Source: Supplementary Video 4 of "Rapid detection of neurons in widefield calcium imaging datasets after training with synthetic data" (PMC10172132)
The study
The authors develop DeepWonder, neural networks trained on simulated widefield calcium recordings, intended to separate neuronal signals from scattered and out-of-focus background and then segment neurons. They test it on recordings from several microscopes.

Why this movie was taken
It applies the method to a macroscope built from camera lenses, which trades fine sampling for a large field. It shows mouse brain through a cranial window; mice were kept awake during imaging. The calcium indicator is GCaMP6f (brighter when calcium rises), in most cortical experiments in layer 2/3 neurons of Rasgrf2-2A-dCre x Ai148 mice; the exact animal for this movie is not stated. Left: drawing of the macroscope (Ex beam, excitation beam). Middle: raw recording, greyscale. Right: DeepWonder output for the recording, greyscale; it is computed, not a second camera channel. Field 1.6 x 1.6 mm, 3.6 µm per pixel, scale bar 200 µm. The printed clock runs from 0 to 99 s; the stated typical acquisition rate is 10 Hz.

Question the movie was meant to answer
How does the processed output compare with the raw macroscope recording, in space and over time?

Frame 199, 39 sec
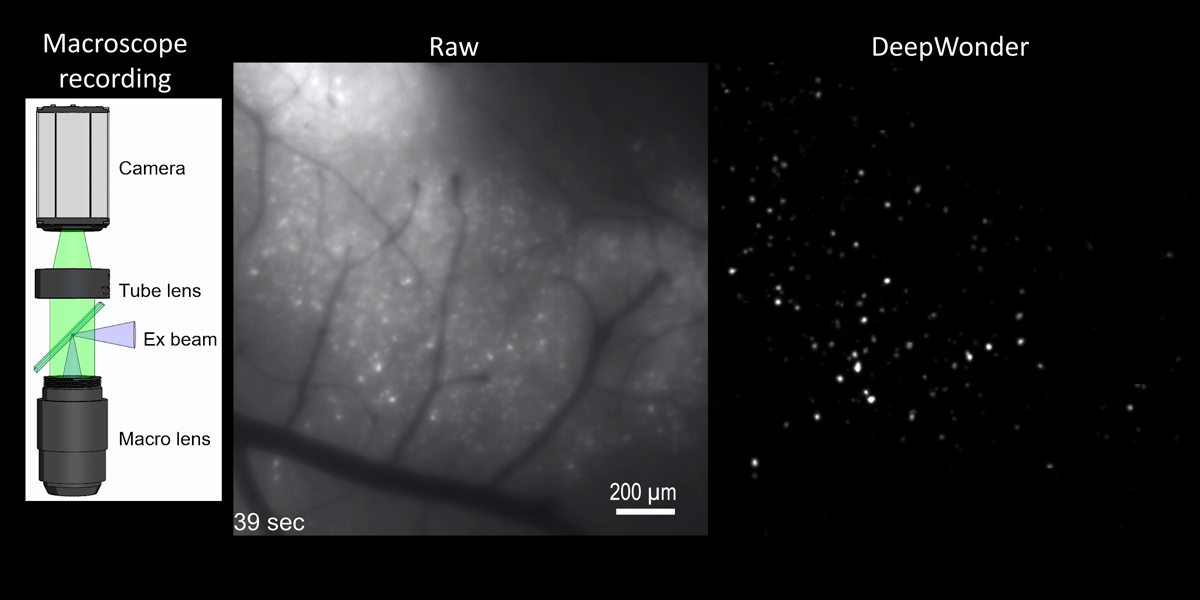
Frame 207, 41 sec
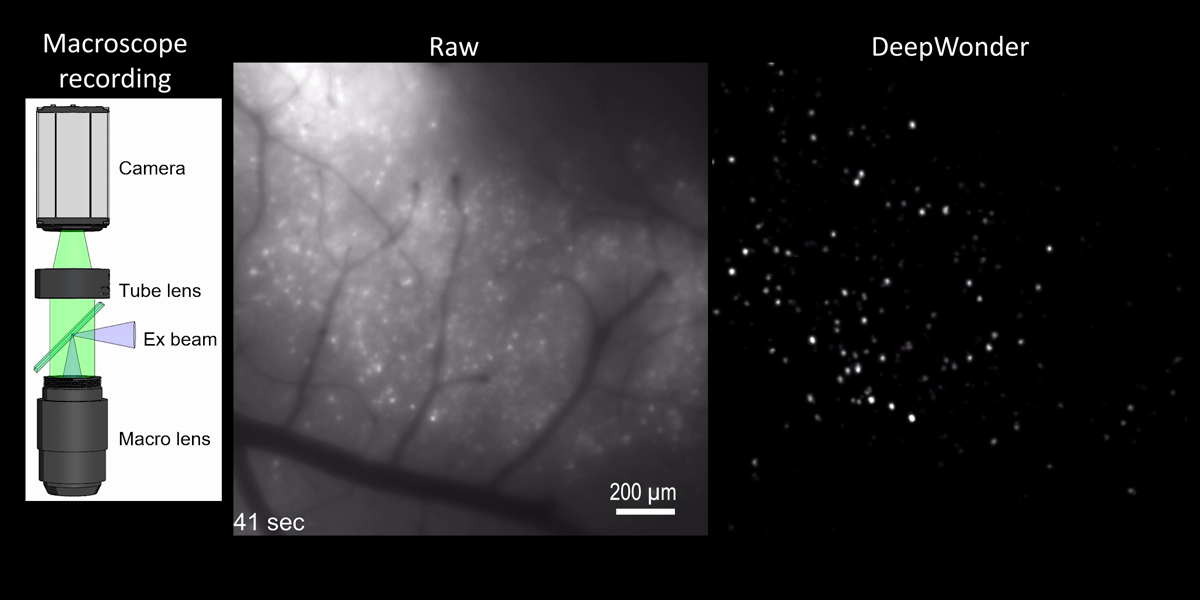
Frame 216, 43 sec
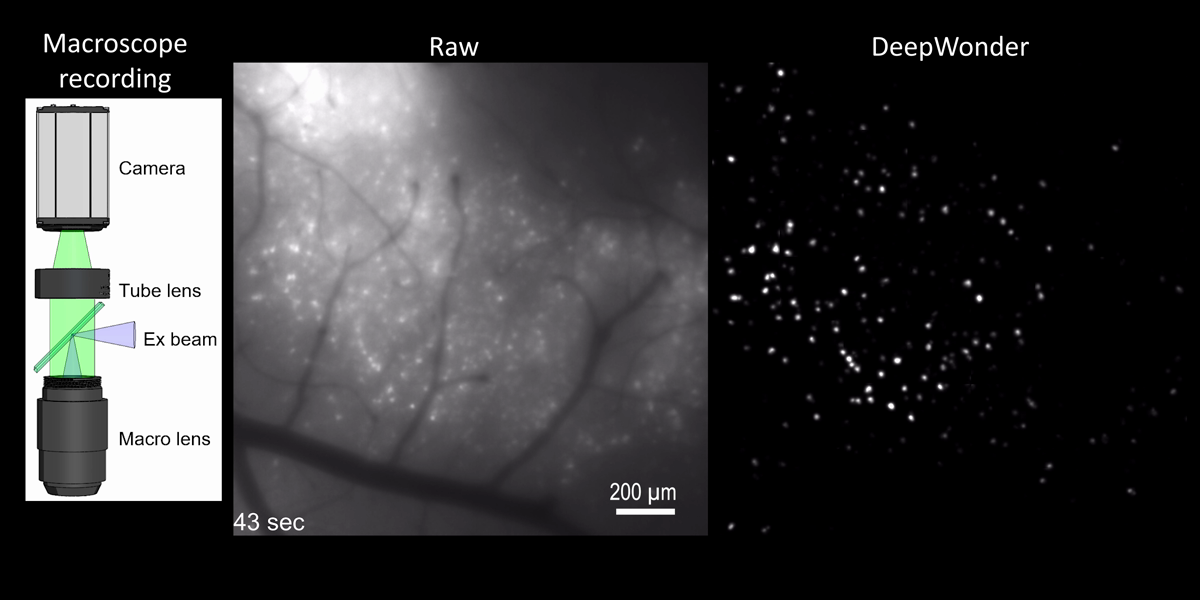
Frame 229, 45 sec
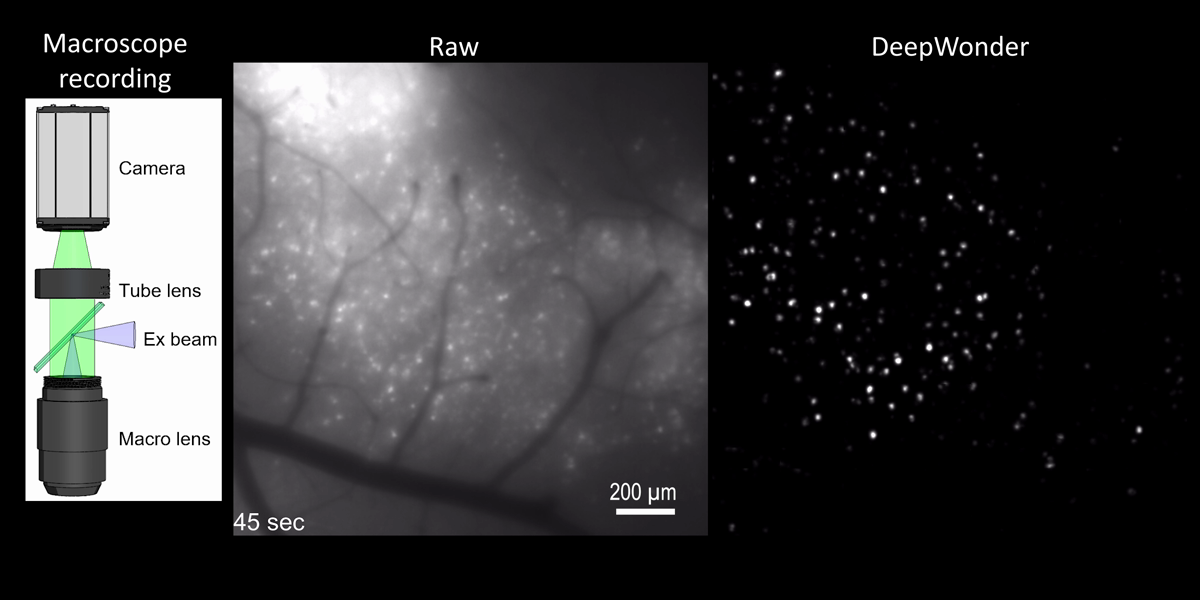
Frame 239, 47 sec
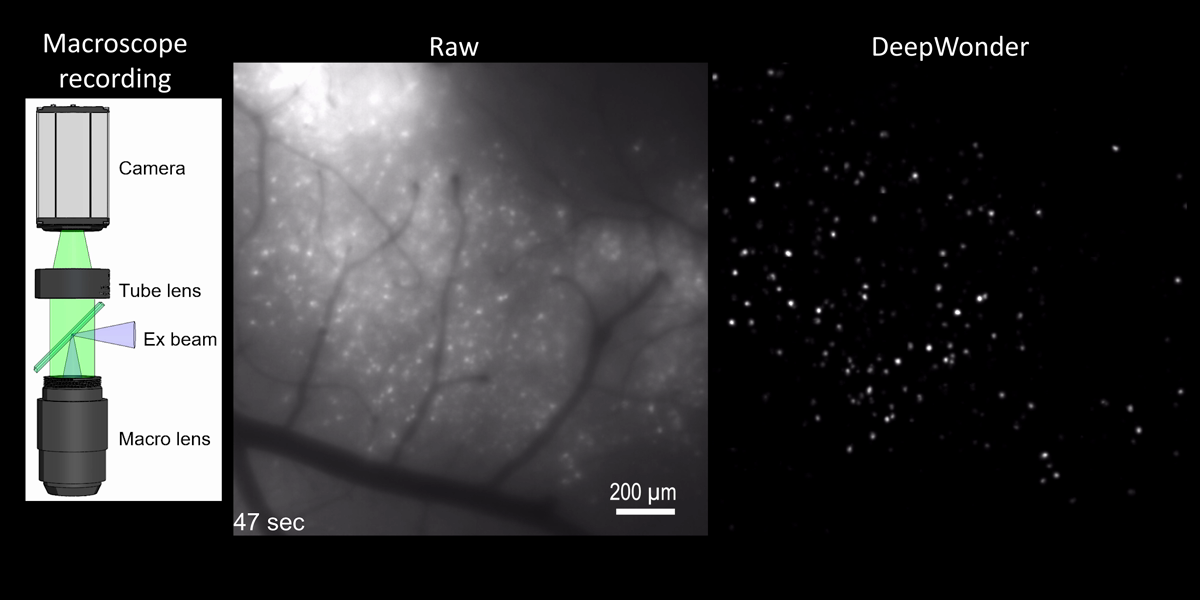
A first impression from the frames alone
Long population episode whose leading group moves over seconds instead of firing in unison. Seen: the low cluster leads at 38-39 s, patch-margin and upper cells at 40-41 s, the left cluster and curved row at 42-43 s, and the group right of the left-hand vessel at 44-45 s. A different left set follows at 46-47 s, with late cells beyond the right-hand vessel. Established: cortical travelling waves usually cross such distances in well under a second. Inference: low cluster to left cluster is roughly half a millimetre by the scale bar, so a handoff over several seconds is too slow for simple conduction. It fits a slow sequence of local assemblies, or changing input during a behavioural bout. Unexpected in a methods demonstration.

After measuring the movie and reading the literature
A long activity burst without clear travel
For about ten seconds many more cells than usual in one patch of awake mouse brain lit up, most for only about two seconds each, with early and late cells largely mixed together, so the described march of activity from group to group is not supported, although a weak drift of a second or two cannot be ruled out.

Two things cannot be tested in this movie: what caused the episode, since no behaviour is shown, and whether any order repeats, since there is one episode in one recording.

The episode itself is real. From about 39 to 49 s, with a tail to 54 s, the raw and processed panels both brighten. At the peak 110 of 669 segmented cells are active together, 16% against 9% at the 99th percentile of time-shifted traces. Shifts are about a tenth of a pixel, and raw and processed onsets agree (rank correlation 0.84 in 279 cells), so the network did not invent it. Cells do not fire in unison: 265 of 669 have at least one onset, mostly one, with runs of about two seconds. But the active pattern changes no faster or slower than at other times, so turnover is not special.

The moving leading group is not supported. Among 296 participating cells in the processed data, position explains 0.7% of onset variance and neighbours are no more alike than chance. An injected gradient of 2 s/mm is recovered in 97% of trials and patch offsets of 2 s in 93%, so a handoff over several seconds would have shown; offsets near one second would not. None of the reader's six groups, as I outlined them, differs from random draws of cells, and three cells supply 35-61% of each group's light.

Some measurements go against a perfectly mixed picture. Raw cell onsets have a weak gradient, upper cells leading by 1.6-2.2 s/mm, explaining 2-3% of variance; it is not significant in the processed data. The diffuse background runs the other way, lower regions rising first by about 0.9-1.5 s/mm, though by centre of mass its slope is ordinary among other windows. Response size clusters weakly at 120-200 um. The two gradients disagree, and the cellular one is opposite to a low group leading. I therefore keep only this: no multi-second handoff, and a weak drift not excluded.

The best reading is a shared rise in drive recruiting largely mixed cells at different moments. Movement or arousal is plausible but untested. The nearest paper opened, PMC6565743, finds 32% of layer 2/3 cells rising at running onset for several seconds, and PMC11136495 describes heterogeneous ensembles following walking and whisking.

The source paper uses the recording to show background removal. Supplementary Fig. 21 plots 42 traces, some peaking near this time, without comment. The finding is ordinary.

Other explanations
1. Multi-second handoff from low cluster to left cluster to central group. For: some bright low cells lead at 38-40 s; low cluster has the earliest group median; lower background rises first. Against: 0 of 6 groups differ from random draws, position explains under 1% of output onsets, raw gradient is reversed, injected controls are recovered. 5%.
2. Weak field-wide drift of 1-2 s/mm under mixed firing. For: raw cells p 0.023 or less; background R2 to 0.51. Against: opposite signs, output p 0.06-0.65, background gradient ordinary among windows. 15%.
3. Fixed cell order without layout. Participation does not match 5 other windows (rho -0.07 to 0.04); order untestable. 7%, compatible with the main reading.
4. Output artefact or display scaling. Against: raw traces give the same onsets, Spearman 0.84 in 279 cells. Under 3%.
5. Motion, focus, blood flow. Shifts about 0.1 px and cell-sized signals argue against it for cells; for the diffuse background blood flow and scattered light are not excluded. Under 3% for the cells.
6. Indicator rise times: onset IQR spans 6 s, too long (established knowledge). Under 2%.
7. Ring-shaped zone in smoothed maps: ring scan p 0.17 output, 1.0 raw. Not supported.

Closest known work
Nearest, PMC6565743 (opened, passages): head-fixed mice, barrel cortex; 32% of L2/3 neurons rise at running onset and the rise persists for several seconds. Same: share of cells (265 of 669, 40%, differently defined) and length. Differs: two-photon, behaviour measured, barrel cortex. Left as new: only a spatial-order test in one episode, with an ordinary outcome.
PMC11136495 (opened, passages): widespread, spatially heterogeneous ensembles align with walking and whisking. Differs: much larger field; it also reports some spatially localised clusters.
PMC10781645 (not opened, abstract): repeated minute-scale sequences in entorhinal cortex; here one episode only.
PMC4974656 (not opened, abstract): weak spatial clustering of V1 tuning in a mostly salt-and-pepper layout.
PMC13331482 (not opened, abstract): intermingled L2/3 subpopulations in sensorimotor cortex during reaching.

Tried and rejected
Linear gradient at three cuts; Moran's I; whole-trace position shuffles at three patch sizes; centroid excursion; named groups; ring scan; volley test (dispersion 1.03, null 99% 1.28); participation in five other windows; RUSH event order. Block cross-correlation lags of a check jump between 0 and 3.4 s and were dropped. An earlier draft called the background uniform from its 0.38 s timing spread; a check shows a lower-first gradient, so that statement is withdrawn. Tests are many and mostly uncorrected.

